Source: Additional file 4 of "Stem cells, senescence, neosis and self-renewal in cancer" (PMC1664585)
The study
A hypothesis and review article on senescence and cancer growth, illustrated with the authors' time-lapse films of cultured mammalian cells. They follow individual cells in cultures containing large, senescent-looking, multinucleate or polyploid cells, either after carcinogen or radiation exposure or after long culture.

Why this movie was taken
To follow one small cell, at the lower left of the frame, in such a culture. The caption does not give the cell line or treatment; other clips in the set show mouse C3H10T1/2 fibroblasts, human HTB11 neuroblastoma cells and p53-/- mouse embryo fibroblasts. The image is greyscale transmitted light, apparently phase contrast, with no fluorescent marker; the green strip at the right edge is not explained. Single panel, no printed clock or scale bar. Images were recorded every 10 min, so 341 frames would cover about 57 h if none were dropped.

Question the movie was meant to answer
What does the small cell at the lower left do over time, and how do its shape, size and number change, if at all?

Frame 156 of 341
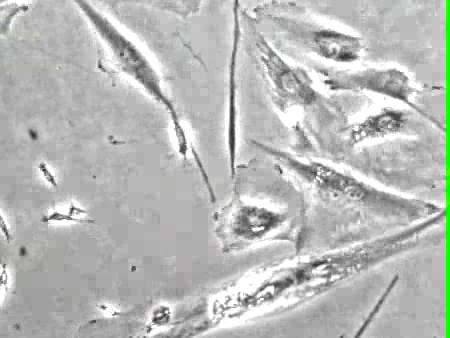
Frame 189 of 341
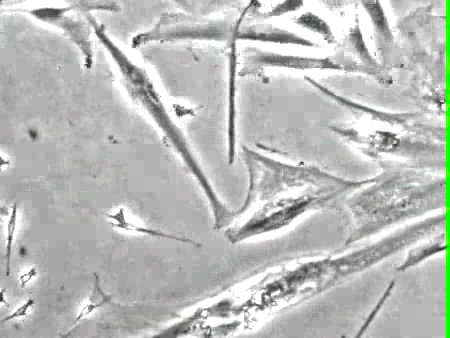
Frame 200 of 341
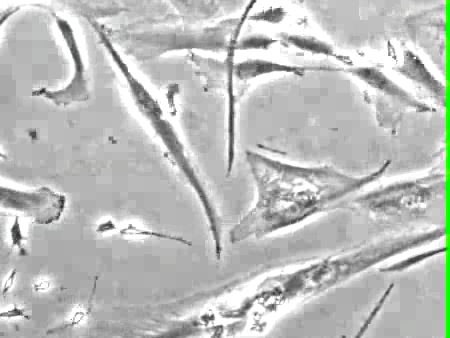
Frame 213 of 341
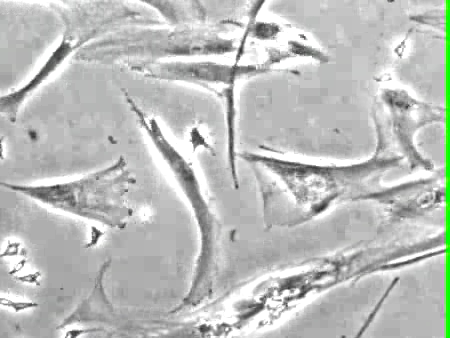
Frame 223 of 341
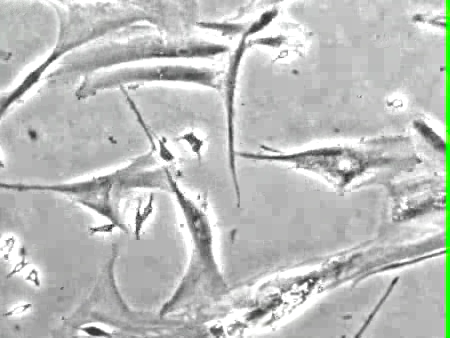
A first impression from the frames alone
Possible rapid second division of a small cell about 10 h after its birth, without visible growth. Frames show a star entering from the left by about frame 39 and not dividing until about frame 154 (roughly 19 h). Two bodies then appear, and one of the pair later meeting in that area balls up and becomes two near frame 216. If that cell was a daughter born at about 154, its cycle was about 62 frames, or near 10 h at the stated interval. Such a cycle is short for cultured mammalian fibroblasts or tumour cells, and no size recovery is visible. Inference: a fast, partly reductive, cleavage-like division series could keep these cells small. The main weakness is that a neighbouring non-daughter spindle was present, so the lineage is not secure.

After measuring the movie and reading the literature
Apparent rapid re-division is probably a neighbouring cell
In the one case examined, a small cell seemed to divide again about ten hours after birth without growing, but tracking suggests, without proving it, that the cell that divided was an older neighbour, and whichever it was it had reached a normal dividing footprint first.

The decisive test, following each cell through two contacts, cannot be made directly. Halos merge, no nucleus is marked and there is no volume measurement. What follows is one case, weighed by size and shape.

The proposal was that a small cell born near frame 154 divided again near 216 without growing. Both divisions are real (2 of 2). The star-shaped cell rounds at 150-151 and is two cells at 152; another rounds at 213-215 and is two at 216. The star had been on screen since about frame 36-40, so its own cycle was at least 110 frames.

The link between the two divisions is doubtful. One daughter leaves. The other meets a spindle-shaped neighbour that had entered from the left by 133-134. They part at 169, meet again at 183 and part at 200. Each time a short cell is left behind, and a cell with a long process lies on the right and later divides. I compared the size and length changes that each identity would require. Three of four comparisons favour the cells keeping their places, so that the spindle divides; length at the second contact favours a swap. Two more measurements weaken the case: just after parting the short cell is spindle-sized (695 pixels, against 704 for the spindle and 578 for the free sister), and by 211-212 the two are equal. I put the neighbour explanation at 0.75 and a true daughter dividing at 0.23.

'Without visible growth' is not supported under either identity. Just before rounding the dividing cell covers 864 +/- 40 pixels, against 578 +/- 39 for a newborn sister and 817-886 for the star shortly before its own division. Its mitotic ball was not clearly smaller. These are projected areas including the phase halo, not volumes, and the star itself measured only 578-650 some 30-50 frames earlier. The short cell was not seen to divide by about 279; if it is the daughter, that is some 127 frames.

Hours depend on a stated ten-minute interval. The clock in Additional file 1 fits it; that in Additional file 6 does not fit its stated five minutes; this movie has none.

No repeat was seen in 3 of 3 other movies opened, all viewed coarsely. The source paper already suggests short cycles followed by size gain in such cells, and its only figure is a cartoon. Nothing secure is left as new. Mechanism, DNA content and G1 length were not tested.

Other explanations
1. A swap at one contact, so the daughter divided at 216, about 61-64 frames after birth. For: length at contact 2, the spindle-like size of the left cell at 169-172, unresolved overlap. Against: 3 of 4 contact comparisons and process continuity. Even then the dividing cell reached 864 +/- 40 px at 206-212, against 578 +/- 39 for its newborn sister, so 'no visible growth' is not supported. About 0.23.
2. A cleavage-like, reductive series. Needs rival 1 plus no growth; footprint and ball size (not volume) argue against it. About 0.02, within rival 1.
3. Codec artefact divisions. Against: rounding lasts 2-3 frames and the bodies persist. About 0.01.
4. Time base wrong (independent of 1-3). S1's clock fits about 10 min per frame (07:47 to 09:27 over frames 115-125). S6's clock gives about 22 s per file frame, not the stated 5 min. This movie has no clock, so hours are conditional; frame counts are not.

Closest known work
Nearest, opened: PMC1664585 (source). Same: short cycles in newborn small cells, then size gain. Different: no tracked interval for this pair in the passages read. Left as new: nothing secure, only a correction of this reading of the movie. PMC11394378 (passages opened): review, small progeny of giant cells proliferate rapidly; no per-cell cycle time found. PMC9865596 (passages opened): small 'Raju' cells forming colonies after irradiation of U-87; no lineage timing found. PMC8334289, PMC5177773: search openings only, not opened. The 2004 primary paper cited by the source was not found by search and not read.

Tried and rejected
Automatic linking through contacts failed because halos merge. First footprint settings missed cells near the lamella; a check crashed; redone with hand-set boxes and turned into swap versus no-swap costs. A bright ball of another small cell at frame 160 was checked as a quick re-division: it respreads as one cell, so brief rounding alone is not division. S5 blob count (40 to 79, frames 1-153) is confounded by migration and merging, and is not a cycle time. The left cell is not followed beyond about 279-286, where the group is crowded. Not possible here: volume, DNA content, cell-cycle phase.

